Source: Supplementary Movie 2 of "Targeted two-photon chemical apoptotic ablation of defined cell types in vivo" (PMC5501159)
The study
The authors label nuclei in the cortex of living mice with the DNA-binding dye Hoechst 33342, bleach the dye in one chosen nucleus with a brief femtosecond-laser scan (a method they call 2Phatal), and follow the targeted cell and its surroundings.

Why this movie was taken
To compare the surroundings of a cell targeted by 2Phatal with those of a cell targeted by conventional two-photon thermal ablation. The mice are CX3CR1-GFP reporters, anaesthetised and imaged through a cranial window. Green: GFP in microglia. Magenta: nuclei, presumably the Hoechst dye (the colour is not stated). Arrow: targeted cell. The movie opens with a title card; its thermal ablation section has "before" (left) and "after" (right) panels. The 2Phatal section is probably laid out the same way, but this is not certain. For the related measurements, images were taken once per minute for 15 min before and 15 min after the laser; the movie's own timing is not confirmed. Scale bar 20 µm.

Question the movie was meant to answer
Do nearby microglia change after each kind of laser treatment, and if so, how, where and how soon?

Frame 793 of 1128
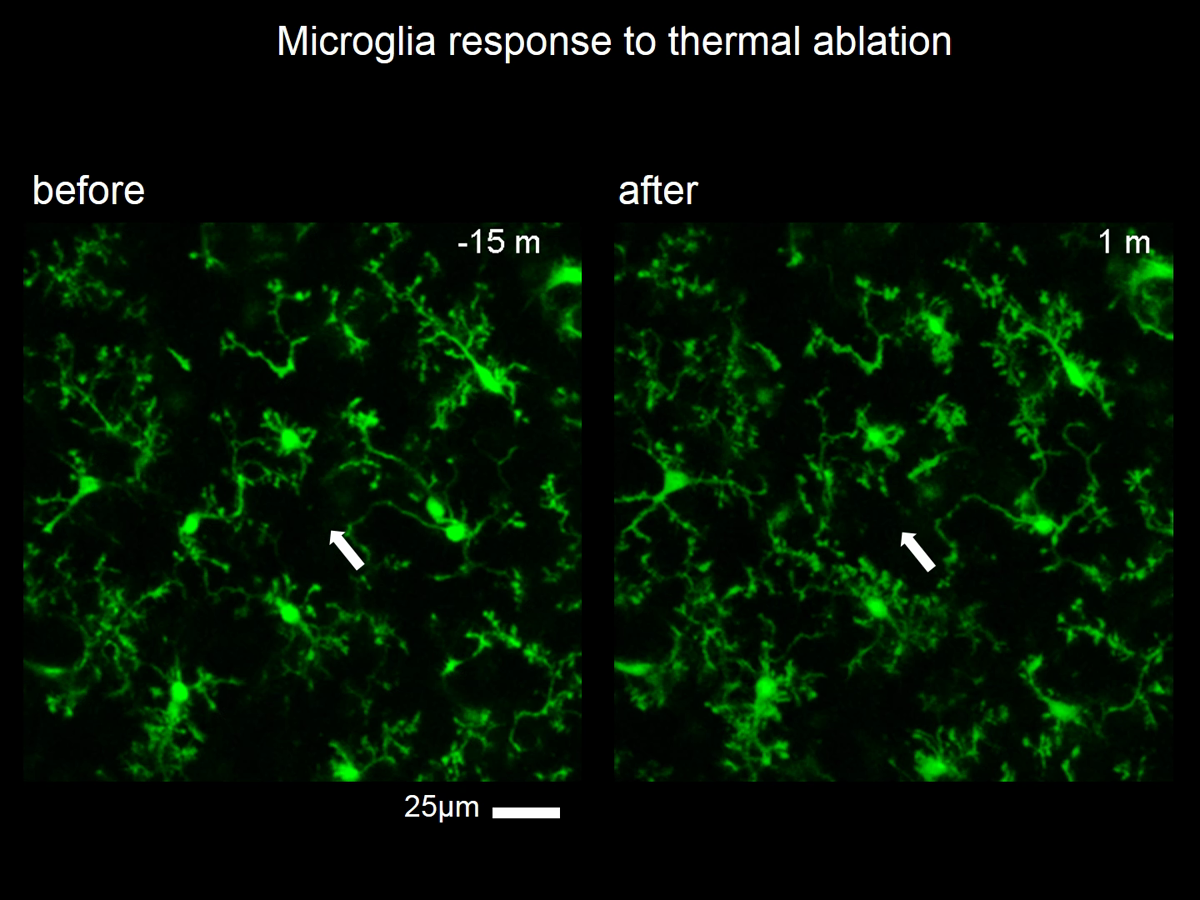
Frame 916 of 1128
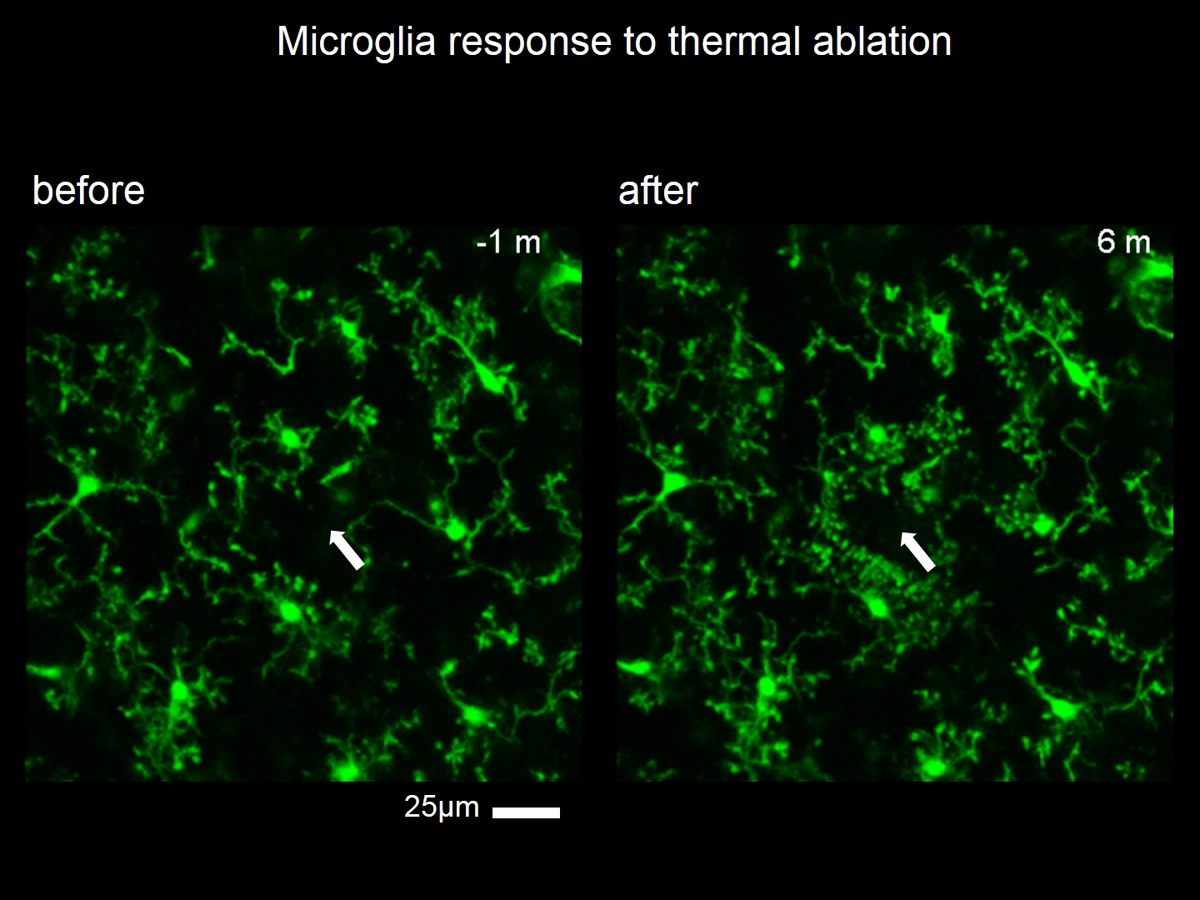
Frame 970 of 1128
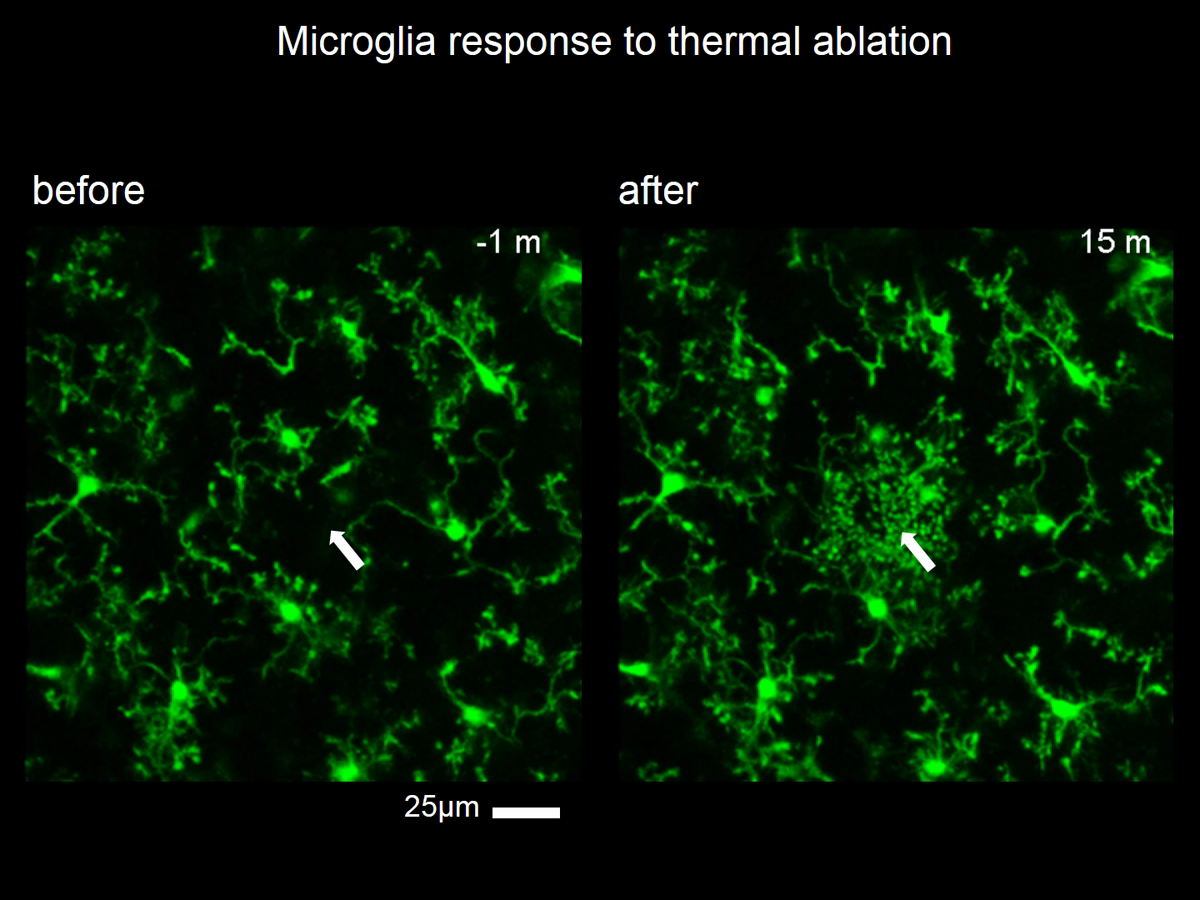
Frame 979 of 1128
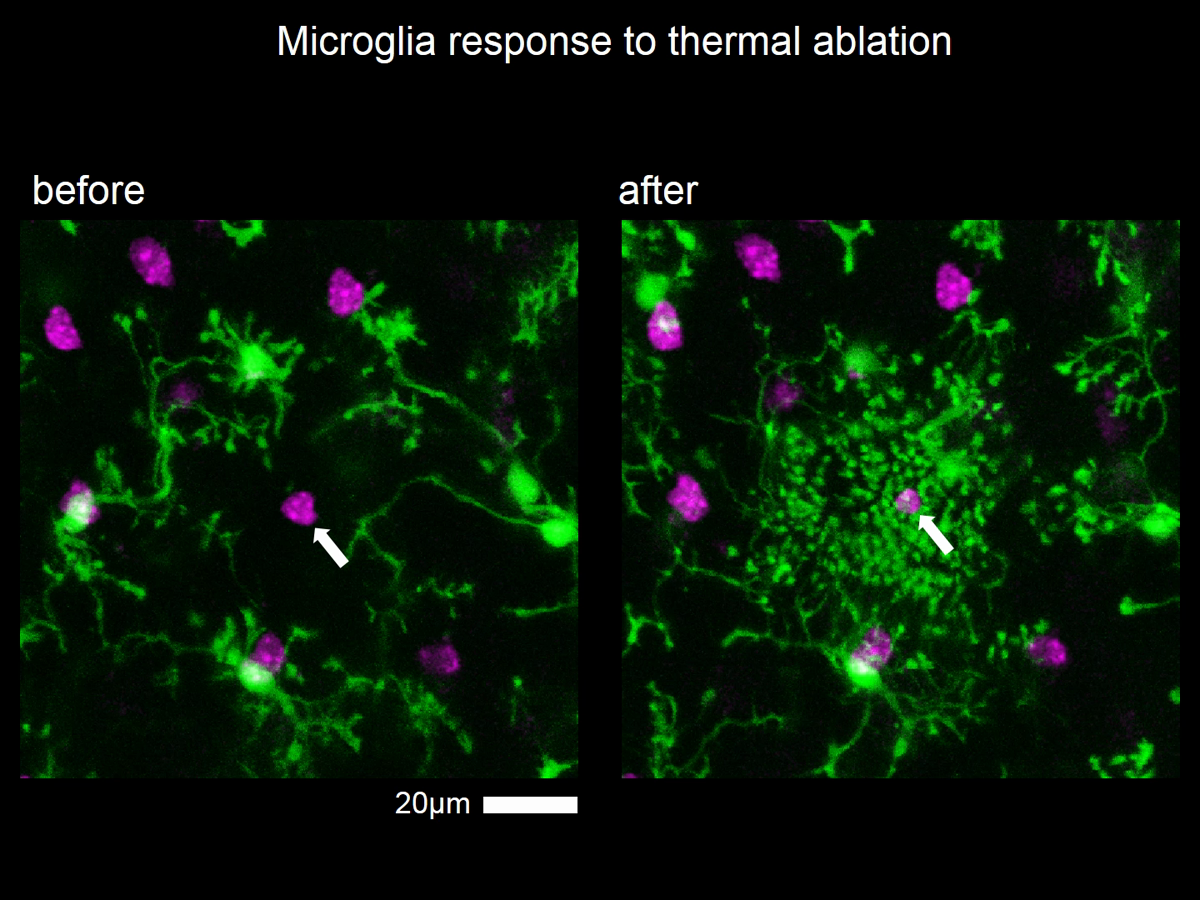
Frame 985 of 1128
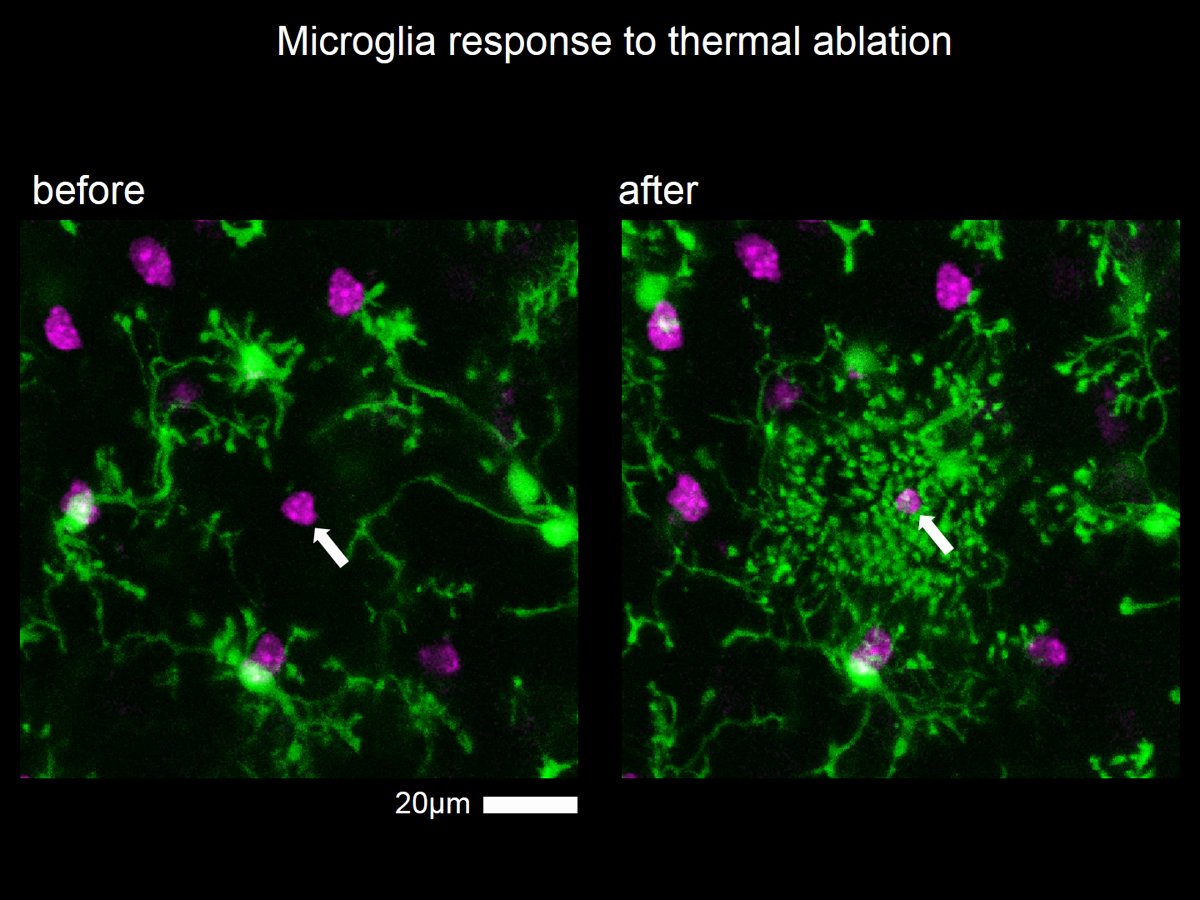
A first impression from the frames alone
The clear space inside the closing ring is not centred on the target. Seen: at 6-8 min bulb-tipped processes border a clear space about 23 µm across (earlier measurement) that lies mostly to the left of the target. Tips on the upper right are already a few µm from the target, and by 15 min the left side fills last. If tips climb a gradient from the dead cell, the last point to fill should be the target itself. Inference: the effective source may be displaced, for example damaged neuropil or a process of the ablated cell; the small satellite signal up and to the left of the lesion in frame 760 hints at a second damage site. Alternatively, tips may pause where agonist saturates or desensitises the receptors, or unequal starting distances and a nearby out-of-focus soma may produce the asymmetry.

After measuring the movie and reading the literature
Off-centre gap likely reflects unequal starting distances
In the one laser-burn film available, microglial branches closing on the burned cell left their last gap to one side; branches on that side had started about twice as far away, which explains much of this without needing a danger signal from elsewhere.

When a cell in living cortex is burned with a laser, nearby microglia send bulb-tipped branches towards it. The first reader saw that the shrinking clear space inside this ring lies to one side of the burned cell and asked whether the attracting signal comes from elsewhere.

The observation holds in the one ablation filmed. Two Hoechst stills registered to the time-lapse place the nucleus consistently, and a faint glow left by the laser appears within 2 um of it. The largest empty circle is 18-22 um across at 6-8 min, centred 7-10 um from the nucleus, mainly to the left; by 11-13 min it is 13-14 um to the left. The target is covered at about 9 min, the left region at about 14 min.

A displaced source is not needed, though it is not excluded. The gap was already off-centre in 9 of 9 pre-laser frames, mainly below the target. One minute after the laser, the nearest tips were 10-13 um away above and to the right, but 21-26 um away on the left and lower left. I moved all tips at one speed towards each of 88 candidate sources. Overlap with the observed gap was highest for sources within about 5 um of the nucleus (0.61), against 0.53 for a source at the void, 0.50 for no movement and 0.29-0.51 for growth without direction. So distance alone fails: distance plus direction towards the target is required. Motion at 5-9 min also points to the target almost as well as to any other place.

Several measurements went the other way. Gap position alone was fitted best by a source 20 um left and 6 um up (error 2.5 um against 3.9 um for the target). The target model keeps the early gap too low and ends 2-4 um too far right. The near-side front passes the target after 9 min, and flow at 12-15 min converges on the gap. A ray-based arrival fit favoured the left, but it is biased. Space filling, a broad or left-lying source, or tips from other depths could each contribute; one planar movie cannot decide.

The satellite spot lies up and to the left, not at the void, and could not be registered. In the 2Phatal field, around an approximate target, coverage did not rise (0.085 to 0.077), against 0.125 to 0.732 after thermal ablation.

The paper scores only fluorescence around the cell. Its Fig. 2b,c show gaps a few um off centre in differing directions, by eye. Published work already measures fronts by sector or flow around the damage centre. The likely lesson is modest: centre-based averages hide uneven starting positions.

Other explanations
1. Attractant source displaced left (about 13%). FOR: points b, c, e, f above. AGAINST: lower gap overlap (0.53-0.57 against 0.61), 5-9 min flow not drawn away from the target, lesion glow at the nucleus. Weakened, not excluded.

2. Second damage spot = inset satellite (about 3%). By the inset scale bar it lies about 5 um left, 6 um up of the main spot, not at the void; a source near there, (-4,6), gives position error 7.9 um and IoU 0.586; median arrival near it is 9 min, as at the target. A faint time-lapse spot at (-1.8,4.3) was equally bright before the laser (21 against 20), but its identity with the satellite is unproven because inset registration failed (r=0.32).

3. Receptor saturation or desensitisation (about 3%). Predicts a halt around the target; tips instead cover it from about 9 min. Untested pharmacologically.

4. Unlabelled soma, vessel, or tips at other depths (about 11%). No nucleus visible at the void in Hoechst and the gap largely fills by 14-15 min; a single plane or projection cannot exclude it.

5. Display or registration artefact: unlikely for a 7-14 um offset, since two stills and the lesion glow agree within about 2 um. The arrow hides the lower-right area in data and models alike, so the downward part of early offsets is uncertain.

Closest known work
Nearest: PMC5783715 (passages opened). Laser damage in slices; distance to the process front in 32 radial sectors around a user-clicked damage centre, and area enclosed by the front. The method already records unequal sector distances. Left as new: only that in one in vivo ablation the closing gap is measurably off the nucleus and much of this follows from starting positions.

PMC7769883 (passages opened): optical flow projected towards the ablation core; a ring of processes converges in 20-30 min in vivo. Radial averages; no offset in passages read.

PMC6513965 (passages opened): front velocity and ring size around the injury spot in vivo.

PMC4424843 (passages opened): nearest ring of microglia responds, second ring does not.

No paper surfaced in eight searches that reports or models the offset; closed-access work was not searchable.

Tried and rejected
Arrow tip as centre (about 6 um off target). Registering the ablation inset (r=0.32, best scale at the search limit). Connected-void centroid (leaks to the right; unstable). Single optical-flow focus (error 2-10 um; before 12 min it lies 3-6 um left and 6-9 um up of the target). Per-region flow signs (noisy). Ray arrival-time source fit (biased to the last-filled area, reported as contrary evidence). Isotropic growth with no source (fails). First baseline run crashed after one frame and was repeated.

